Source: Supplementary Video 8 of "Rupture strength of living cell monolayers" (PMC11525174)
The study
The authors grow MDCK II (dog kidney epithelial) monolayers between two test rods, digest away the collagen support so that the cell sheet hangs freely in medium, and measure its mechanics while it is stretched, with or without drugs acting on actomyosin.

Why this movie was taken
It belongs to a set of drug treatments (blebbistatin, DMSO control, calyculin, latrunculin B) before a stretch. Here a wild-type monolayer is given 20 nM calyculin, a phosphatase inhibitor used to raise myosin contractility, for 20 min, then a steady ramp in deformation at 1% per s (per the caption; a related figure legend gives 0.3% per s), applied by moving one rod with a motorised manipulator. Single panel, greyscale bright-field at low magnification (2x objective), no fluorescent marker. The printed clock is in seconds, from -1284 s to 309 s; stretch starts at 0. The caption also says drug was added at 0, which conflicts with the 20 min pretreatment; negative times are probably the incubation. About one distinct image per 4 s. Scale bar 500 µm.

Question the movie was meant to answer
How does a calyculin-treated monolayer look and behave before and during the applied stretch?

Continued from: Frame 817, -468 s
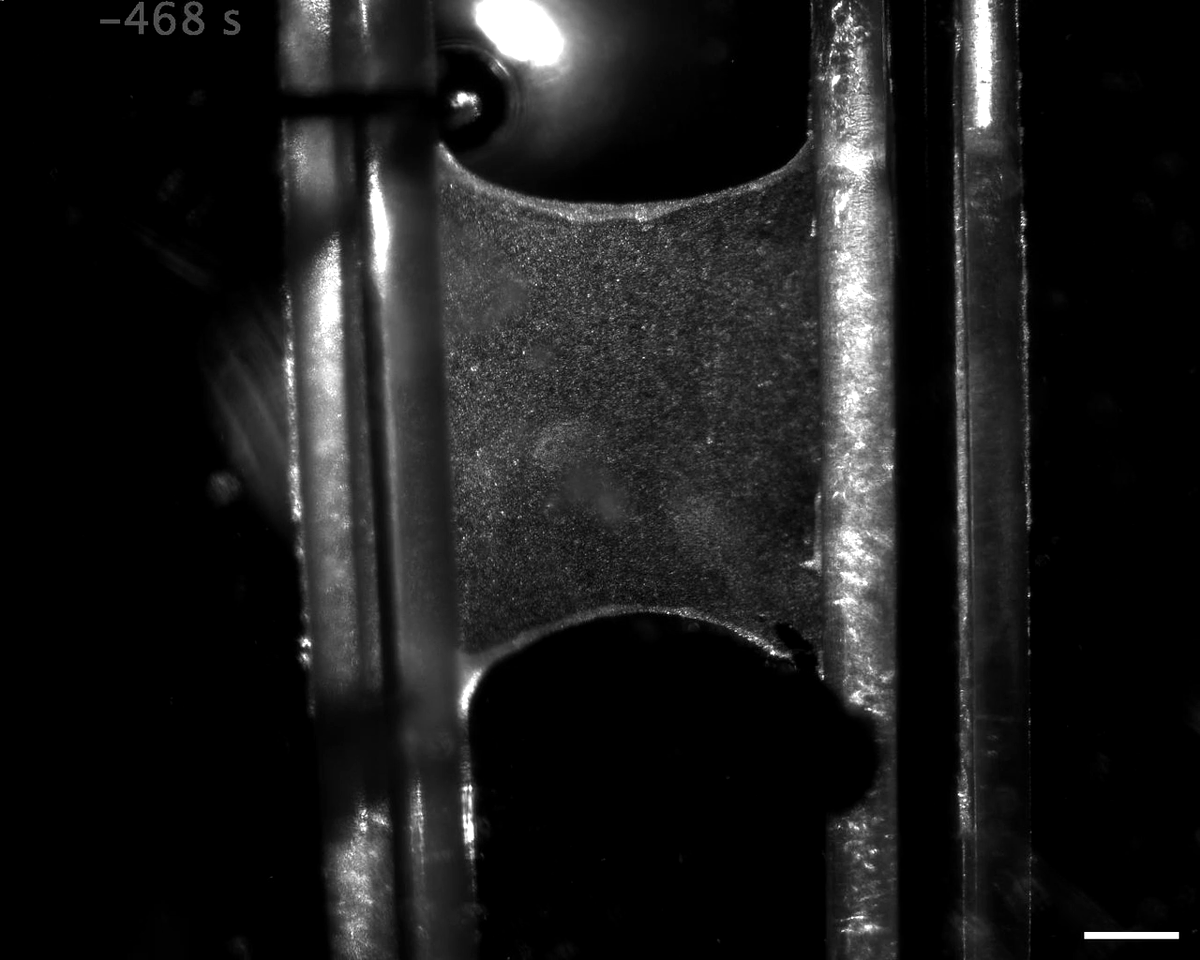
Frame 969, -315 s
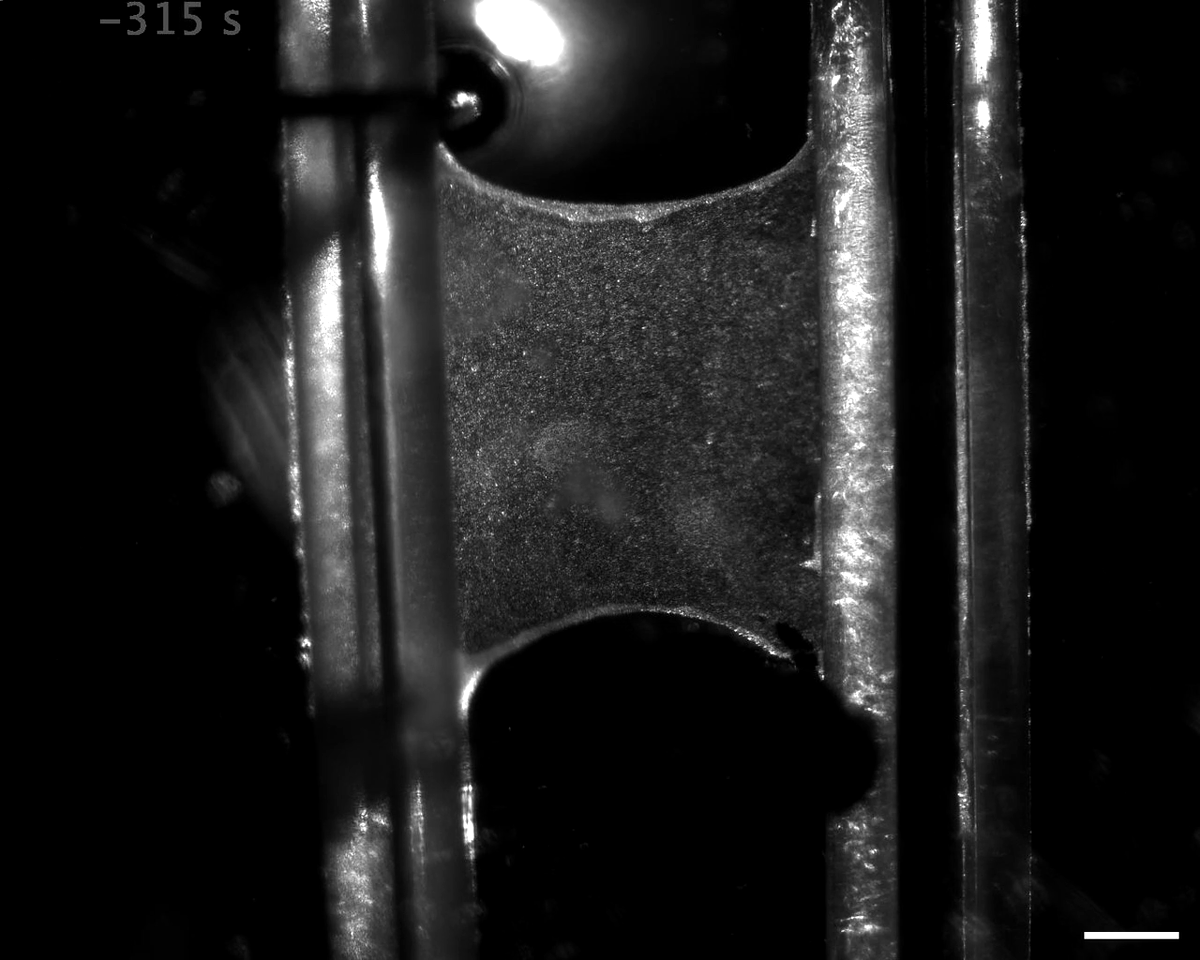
The monolayer is still close to mechanical balance about sixteen minutes into the probable incubation, with roughly five minutes left before the stretch. Its margins go on closing very slowly, by about 7 µm over these 150 s, the lower a little more than the upper. The small kink in the upper rim and the specks within the sheet otherwise keep their places, and the ragged corner does not visibly extend. No part of the tissue is therefore shortening strongly at a neighbour's expense, and junctions and rod attachments hold without slipping.

Small shifts in the cells' scattered light show no clear trend, and the rod's reflection changes too, so they are poor evidence of altered cell shape.

Slow creep and a mild rise in myosin pull would both narrow the sheet this way. If calyculin has raised myosin phosphorylation, cortices and junctions are probably entering the stretch with higher tension at nearly unchanged length, but a weak drug response would look the same here.

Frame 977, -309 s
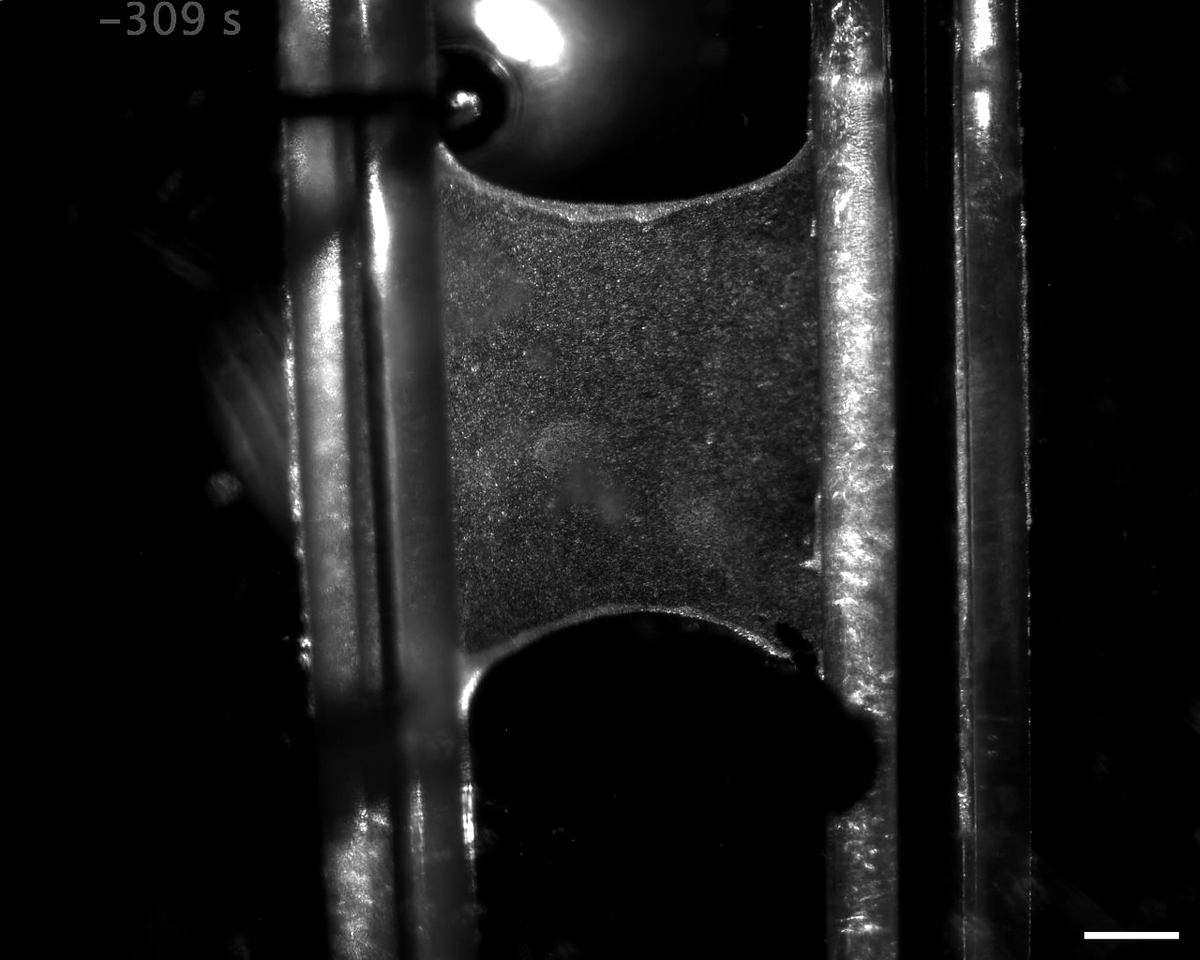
The monolayer shows no visible change over these 6 s, about sixteen minutes into the probable incubation. Its free margins, the kink in the upper rim, the ragged corner and the specks within the sheet all keep their positions relative to the rods. Junctions and rod anchorages therefore neither slip nor tear under the present load.

The absence of even a brief twitch or local recoil also means no group of cells is seen contracting in a pulse large enough to displace its neighbours, although pulses confined to single-cell cortices would be too small to see here. If calyculin has raised myosin phosphorylation, the cells are probably holding a sustained, nearly isometric pull, but a weak response would look the same. The interval is too short to add to the evidence on slower tension build-up.

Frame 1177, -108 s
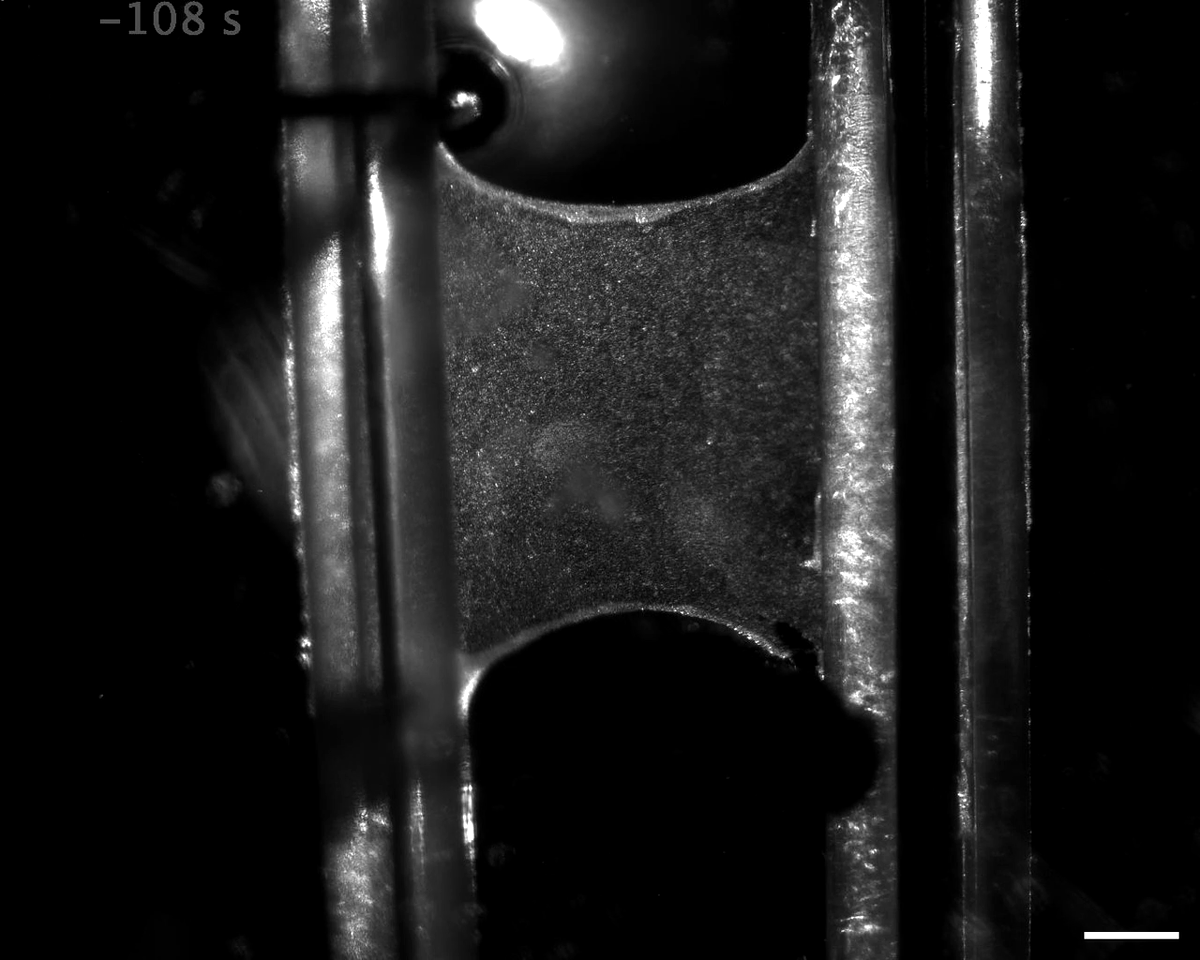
The monolayer narrows a little faster over these 200 s, to about 19.6 minutes into the probable incubation, so this is close to its final state before the stretch. Both margins draw inward by several micrometres, closing the width by about 14 µm or 0.6%. The kink in the upper rim and the specks within the sheet shift by only a few micrometres, and the ragged corner does not extend.

Nearly the full pretreatment has therefore passed without bulk retraction, tearing or new gaps between cells. The slow narrowing would fit a late rise in myosin pull, but the sheet treated with DMSO in this study narrows gradually too, so creep under resting tension is enough to explain it. If calyculin has raised myosin phosphorylation, junctions and rod anchorages are carrying nearly all the added pull at fixed length. The coming stretch will load these same junctions further. The ragged corner is a plausible place for failure to begin, because the hole there tends to concentrate stress, but it shows no sign of yielding yet.

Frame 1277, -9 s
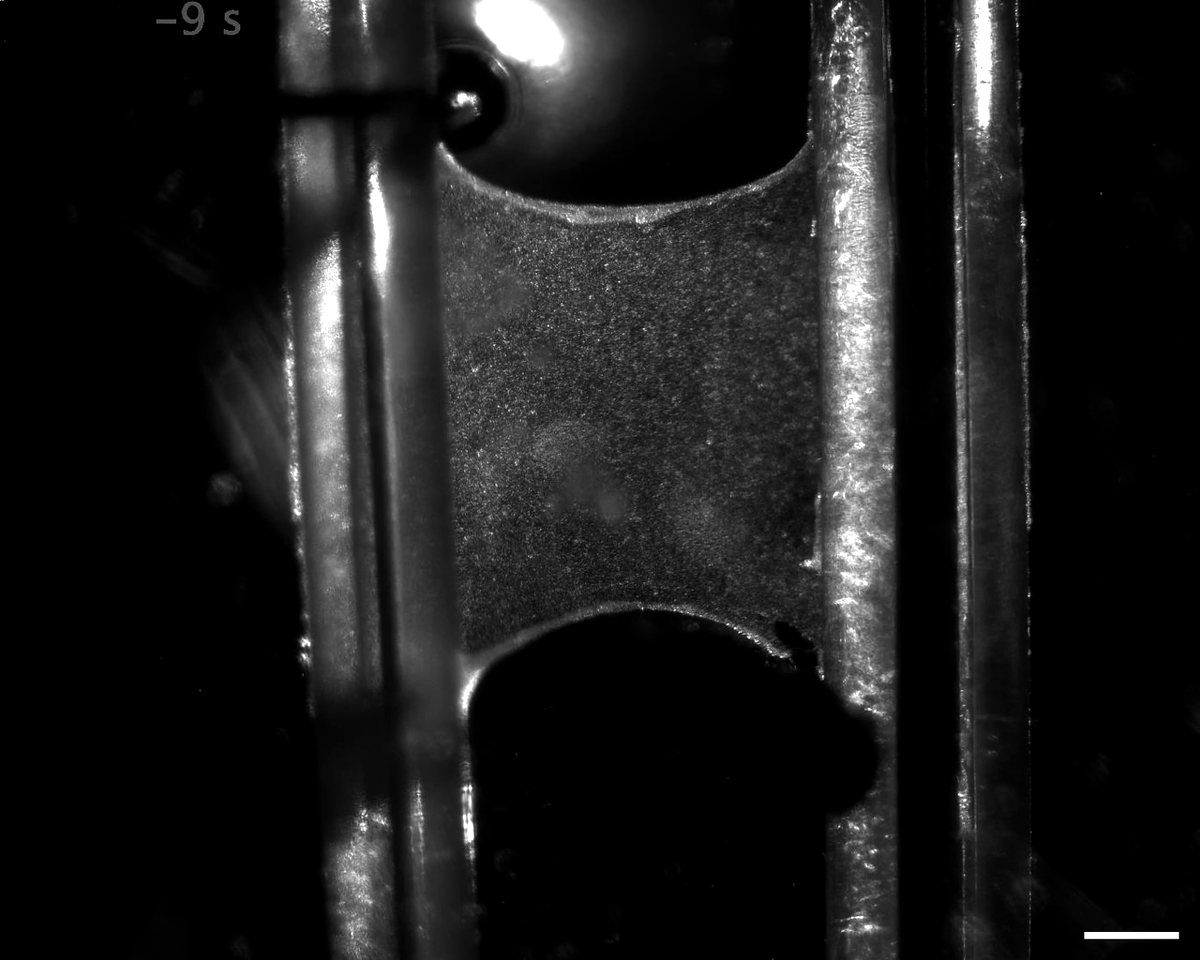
The monolayer reaches the end of its pretreatment, about 21 minutes after the first frame, with the stretch 9 s away. Over these 99 s its margins close by another 4 µm or so, continuing the slow narrowing, while the ragged corner does not extend and no sudden late contraction occurs.

Over the whole wait the sheet has lost about 50 µm, or 2.2%, of its width near the waist. Specks close to either rod have also drifted up to about 15 µm toward the interior, as if the middle of the sheet gathers slightly at the expense of its ends. The study's DMSO-treated sheet also loses 2.2% of its width in its 20 min wait, so this narrowing cannot be credited to calyculin; slow creep under resting tension is enough.

This is effectively the unstrained reference state: a sheet spanning a gap of about 1.9 mm, with no visible slack or folds across its interior. If calyculin has raised prestress, cortices and junctions already carry it, and stretch will add to that load from the first increment. The taut appearance does not prove such a rise, since ordinary resting tension would look the same.

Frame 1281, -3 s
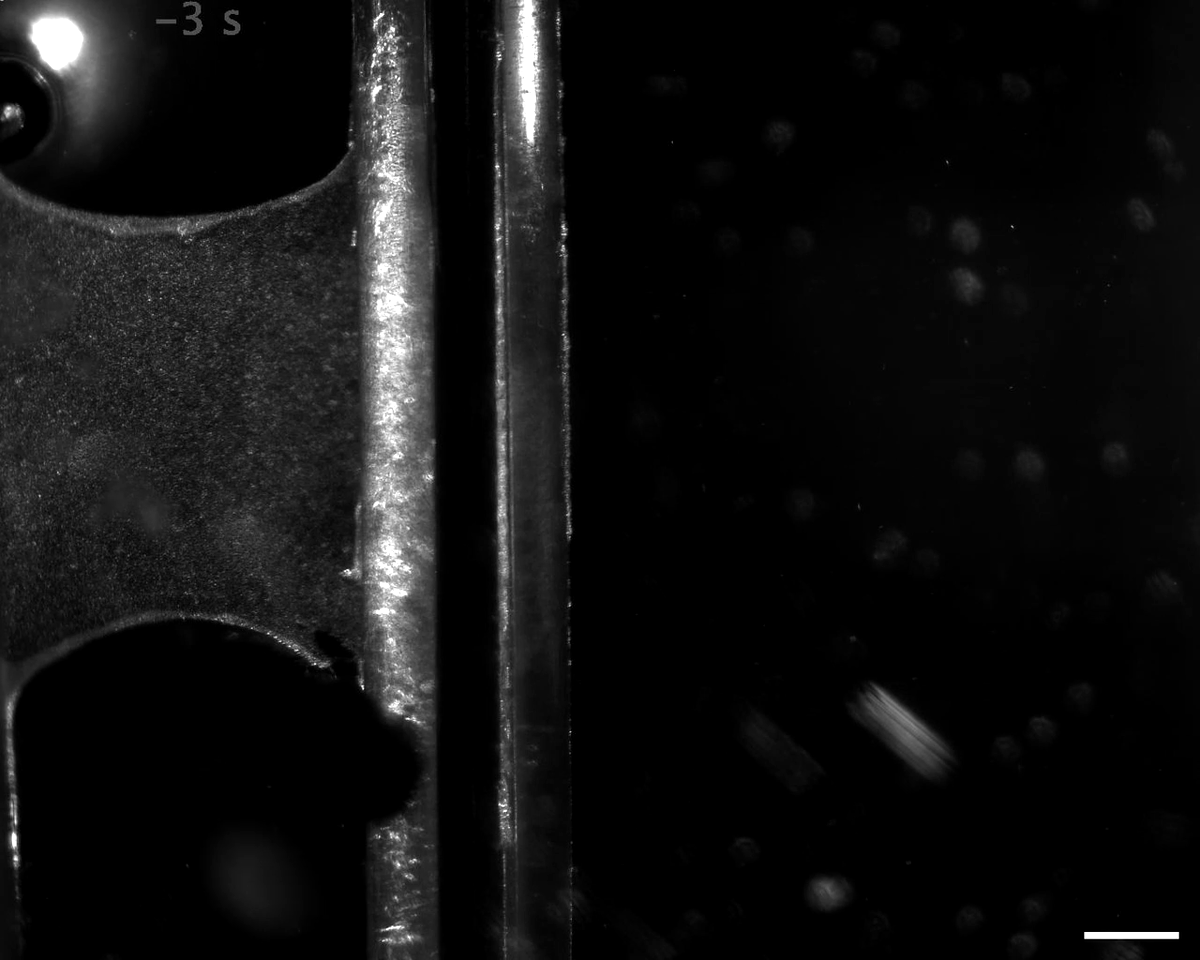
The monolayer is still unstretched and in mechanical balance 3 s before the ramp. Between -9 and -6 s the tissue, both rod attachments and the bubble beside it shift together by about 2.5 mm. That is most simply the field being re-centred, probably to leave room for the rod to travel, and it is not contraction or deformation of the sheet.

Within the cells' own frame of reference almost nothing moves: the gap between rods stays near 1.9 mm to within about 25 µm, the kink in the upper rim and the ragged corner keep their distances from the rod to a similar precision, and the sheet's width at its waist is unchanged. Junctions and anchorages have therefore not visibly slipped during the repositioning, so the reference state still holds. The sheet's grain looks dimmer, but probably because its place under the illumination changed, so this says nothing about cell shape. The anchorage at the far rod now lies at the edge of view, so slip there would be harder to detect.

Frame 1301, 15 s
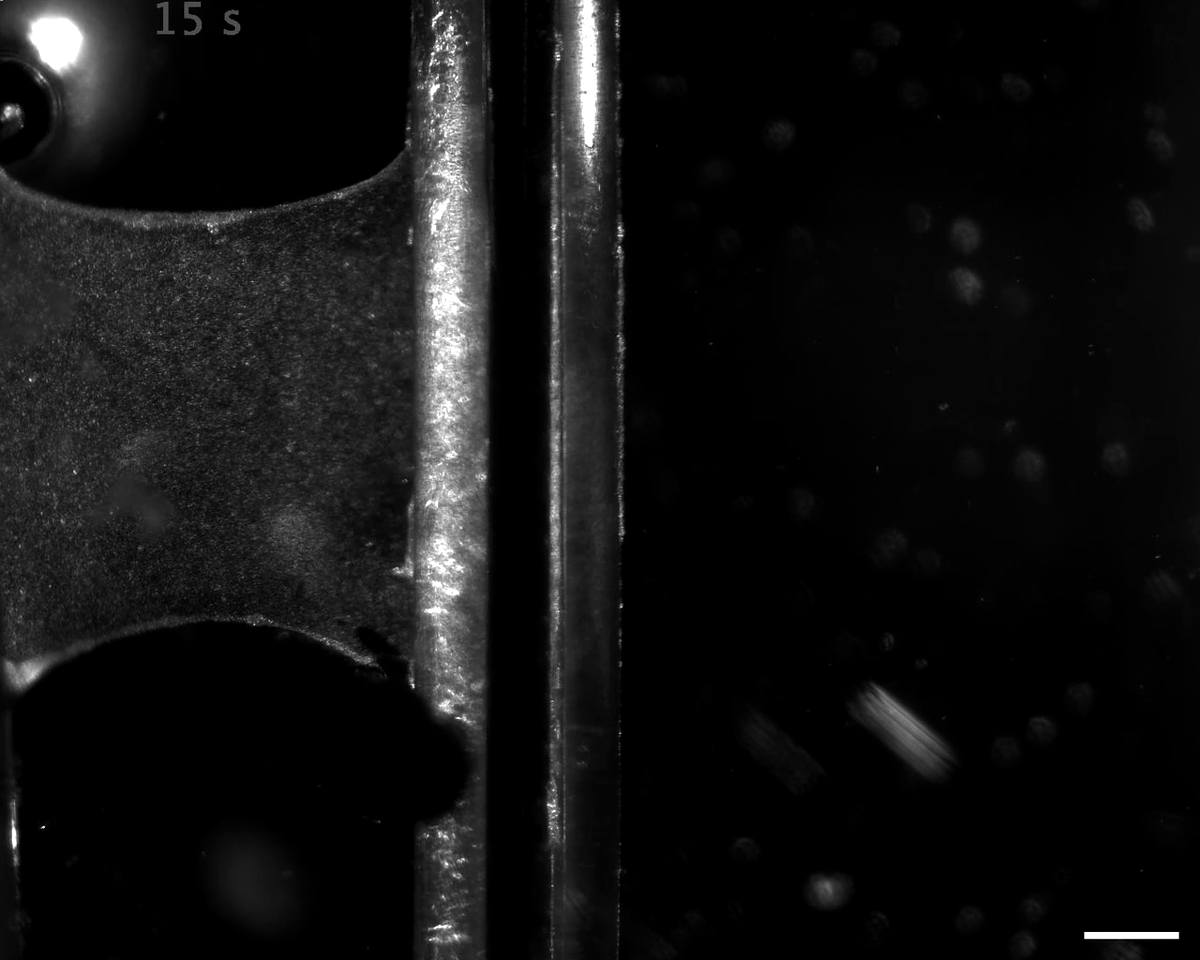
The monolayer is now being stretched, and its cells take up the strain without visible failure. By 15 s the moving rod has travelled steadily by about 285 µm, lengthening the gap by some 15%. That fits the caption's 1% per s rather than 0.3%.

Tissue displacement rises smoothly from one rod to the other, so the interior strains evenly and its cells probably elongate; this is too fast for division or extensive rearrangement to supply the length. The interior nevertheless lengthens by only about 11%, roughly three-quarters of the gap strain. Specks near the far rod already move about a quarter as far as the moving rod does. Some length is therefore supplied at the two ends, probably by tissue that lies behind the rods and stretches with the rest, or by tissue drawn off them. The waist barely narrows, so projected area rises and cells probably thin at near-constant volume.

The hole in the ragged corner elongates a little but does not propagate inward. At the far rod's lower corner, tissue that formed a bright crescent before the stretch swings onto the rim as the margin straightens; that is probably a change of tilt, since the corner does not visibly peel back. Cortices can only partly remodel over seconds, so tension is probably rising, though no force is shown.

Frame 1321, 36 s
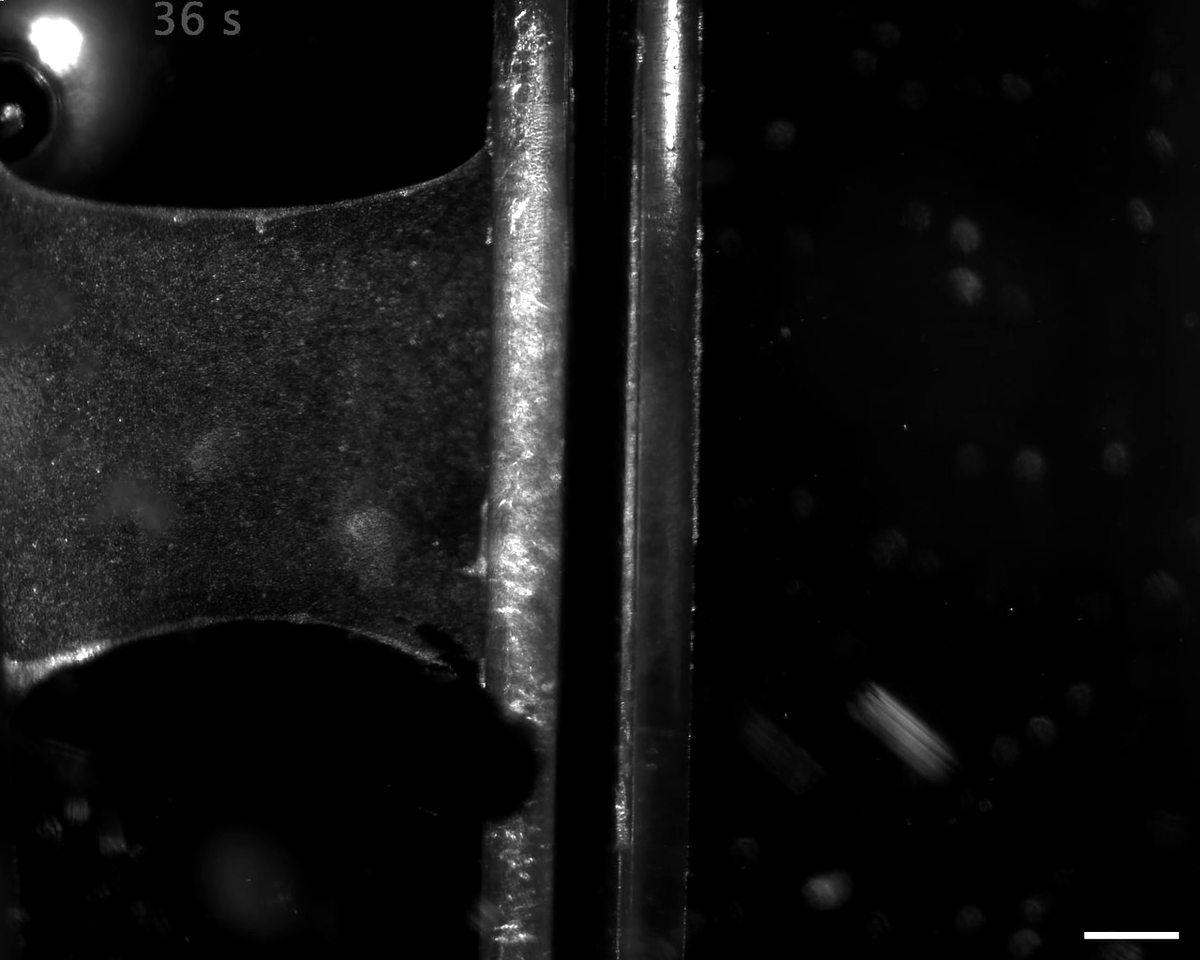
The monolayer keeps stretching without rupture: the rod travels another 400 µm or so, bringing the gap to roughly 36% above its starting length, still at about 1% per s. The waist does not narrow and the upper margin flattens slightly, so projected area grows almost as fast as length. The cells are probably elongating and thinning to match, with junctions passing the load between them; new cortex and junctions can hardly form this quickly.

Strain in the interior remains even from one end to the other but has reached only about 26%, still near three-quarters of gap strain. Because that share has not changed since the first seconds, the extra length at the ends is more simply tissue hidden behind the rods and stretching at the same rate than an anchorage that peels progressively. The kink in the upper rim, moving about 60% of the rod's travel, fits this.

The hole in the ragged corner lengthens a little but does not cut into the sheet. In other suspended epithelia, keratin progressively takes up load at large strains; neither that nor calyculin's contribution is visible here.

